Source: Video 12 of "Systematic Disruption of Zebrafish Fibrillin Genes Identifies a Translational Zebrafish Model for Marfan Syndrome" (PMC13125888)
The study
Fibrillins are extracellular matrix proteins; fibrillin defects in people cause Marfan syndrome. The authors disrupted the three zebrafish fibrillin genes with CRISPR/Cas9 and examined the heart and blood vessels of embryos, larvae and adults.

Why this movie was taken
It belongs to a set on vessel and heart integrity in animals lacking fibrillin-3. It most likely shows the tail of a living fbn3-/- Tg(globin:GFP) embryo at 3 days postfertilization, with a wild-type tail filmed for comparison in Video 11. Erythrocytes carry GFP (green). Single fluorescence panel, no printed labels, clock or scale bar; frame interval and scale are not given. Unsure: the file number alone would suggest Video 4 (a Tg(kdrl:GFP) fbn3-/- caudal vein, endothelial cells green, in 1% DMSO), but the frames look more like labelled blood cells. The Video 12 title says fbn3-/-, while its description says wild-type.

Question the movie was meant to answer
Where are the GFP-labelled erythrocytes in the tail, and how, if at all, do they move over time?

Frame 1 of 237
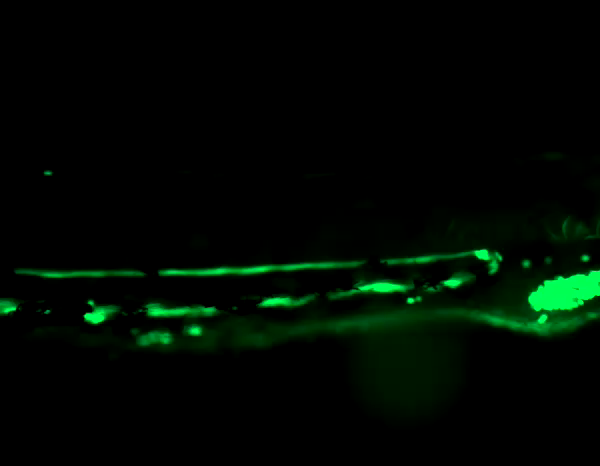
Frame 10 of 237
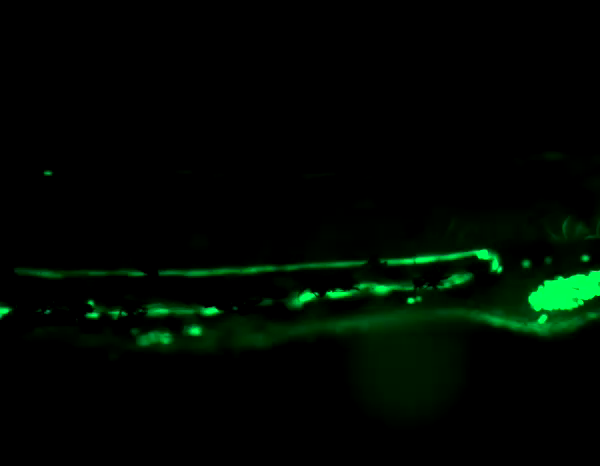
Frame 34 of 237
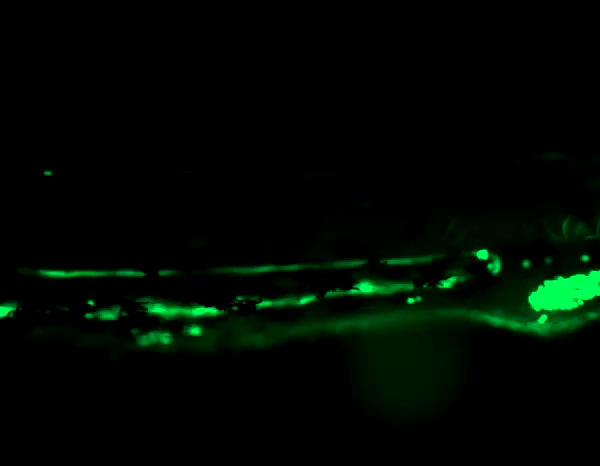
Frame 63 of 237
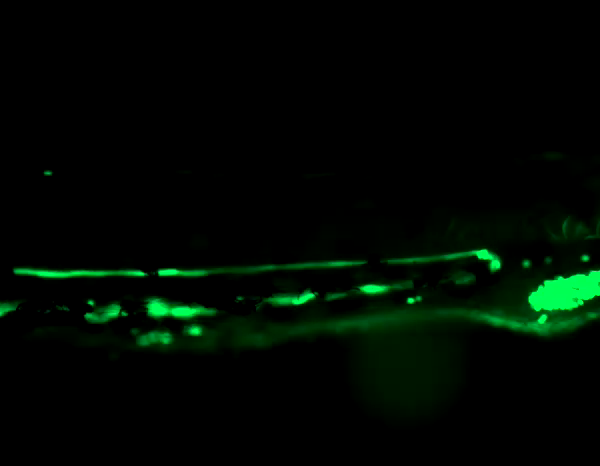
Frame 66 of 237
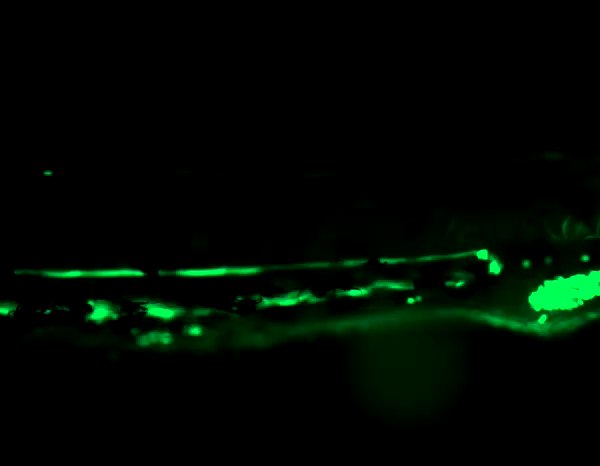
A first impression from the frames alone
A large, sharply bounded mass of packed erythrocytes stays static beside a working circulation. Frames: the mass is saturated, has a scalloped edge as if made of packed round cells, and keeps the same outline from first to last frame while cells keep rounding the turn next to it. No cells are seen entering or leaving. Knowledge: a normal 3-day tail does not usually hold a store of red cells at its tip, and fibrillins contribute to vessel-wall matrix. Inference: this could be a sealed older bleed, a blind dilated vessel pocket, or a clot. A mechanical tail injury or biopsy is also possible and would have nothing to do with fibrillin-3. Saturation could hide internal motion.

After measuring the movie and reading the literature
Stationary pool of red cells in tail
In one living zebrafish tail, probably from a fish lacking fibrillin-3, a dense pool of what appear to be red blood cells sits motionless just beyond the point where working blood flow turns from artery to vein, which fits the blood leakage and build-up in the tail that the authors already report.

What could not be tested comes first: no vessel-wall marker, no lower exposure and no sibling counts exist here, and the supplemental picture for this experiment could not be displayed. Leakage and a fibrillin cause are therefore inferred, and everything below concerns one embryo.

A zebrafish tail carries blood out along the artery, around a loop and back through the caudal vein. In this movie that loop works. Beyond it, towards the tail tip and the belly side, lies a dense pool of what appear to be red cells that does not move.

The stillness is real. Each image is shown about three times, leaving 80 distinct frames. In 80 of 80 the pool keeps its outline and its area within 0.4%, whereas brightness in the artery and at the turn varies by over 40%. The core is overexposed; the unsaturated rim and gaps vary by about 2%. One unlocated point around it did change by 56 grey levels.

Two parts of the first description go too far. The pool runs off the frame, so it cannot be called sealed. Only its upper edge is sharp; its lower side merges with a diffuse glow. The authors attribute diffuse tail signal to degraded red cells, but a similar fin-margin glow occurs in presumed wild-type mmc11.

Comparisons agree loosely. Presumed wild-type mmc11 has only a thin static stack. Presumed mutant mmc8 has static patches beside flow and mmc7 does not, but injected dye confounds that pair. Against specificity, presumed wild-type mmc1, apparently heart-stopped, also holds a static patch.

The file's identity is uncertain. It shares its frame size with mmc1 and mmc3, so it may be Video 4, a younger vehicle-treated mutant, rather than Video 12. Lack of intersegmental flow fits a younger stage. Both titles say fbn3-/-, although Video 12's description says wild-type. At a younger stage, early red cells stranded in a vein pocket become a serious rival (about 30%).

The paper already says that fbn3-/- caudal veins are leaky and that red cells accumulate in the tail. The best reading is that this movie shows that accumulation (about 55%). It adds only that the pool is compact and motionless beside preserved flow. Trapped or clotted red cells in this vein bed are also known from ccm2 and smarca5 mutants. Interest is low.

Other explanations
1. Cells held inside a blind or cavernous caudal-vein pocket, including primitive red cells that never entered circulation: about 30%. For: this file (mmc4) has the same 600x466 frame as mmc1 and mmc3, which show motionless packed signal as expected for heart-stopped (BDM) Videos 1 and 3. By position this file would be Video 4, a vehicle-treated fbn3-/- embryo captioned 24 hpf and titled 2 dpf, which fits the lack of intersegmental flow. Presumed wild-type mmc11 has a static stack in a blind tip (CV 0.02-0.05). Against: the large size and position off the vessel line; Video 4 is captioned kdrl:GFP (endothelium), whereas this looks like blood; mmc3 has 52 of 53 frame steps identical, so its stillness says little.
2. Clot or thrombus: about 7%. The paper mentions embolism in severe mutants; smarca5 mutants form clots in the caudal vein plexus. Flow passes freely beside this mass.
3. Handling injury or biopsy: about 5%. Finclipping is described only at 3 months; mounting damage cannot be excluded. Red cells gather at clipped larval fins.
4. Autofluorescence or another GFP tissue: about 3%. The notochord is dorsal and dimmer, and the edge looks scalloped; scallop size was not measured against cells.
5. Frozen-video artefact: rejected, because flow beside it changes in the same frames.

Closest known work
Nearest: PMC13125888 (source, opened): erythrocytes leak and accumulate in the fbn3-/- tail. What is left as new is only a description: in one embryo the accumulation is compact and still beside working flow.
PMC8175082 (opened, passages): ccm2 CRISPR embryos have dilated caudal venous chambers with trapped erythrocytes and sluggish flow. Same vessel bed; clearly intravascular and blocked by pillars.
PMC8594921 (opened, passages): smarca5 mutants form red-cell clots in the caudal vein plexus from about 40 hpf, some of which migrate or break off; cause is red-cell aggregation.
PMC13234416 (opened, passages): red cells gather at amputated larval tail fins; the injury rival.
PMC8564058 (seen in search only): caudal vein plexus fusing into sac-like vessels.
The earlier pfd and sco fbn3 mutants are cited by the source; those papers were not found in my searches.

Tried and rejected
Saturation hiding motion: unsaturated border and interior pixels are also still; core motion remains unmeasurable. Repeated frames: found and removed. Rocking of the satellite cell: no heartbeat-like rhythm, only a slow stepwise drift comparable to a 0.48 px shift of another static spot; dropped. Counting cells entering or leaving: impossible, cut by the frame edge. File identity by numbering: mmc8 fits Video 8, mmc10 Video 10, mmc12 Video 13, so mmc4 could be Video 4 or a displaced Video 12; both titles say fbn3-/-, but the Video 12 description says wild-type. mmc2, 5, 6 and 9 were not opened.

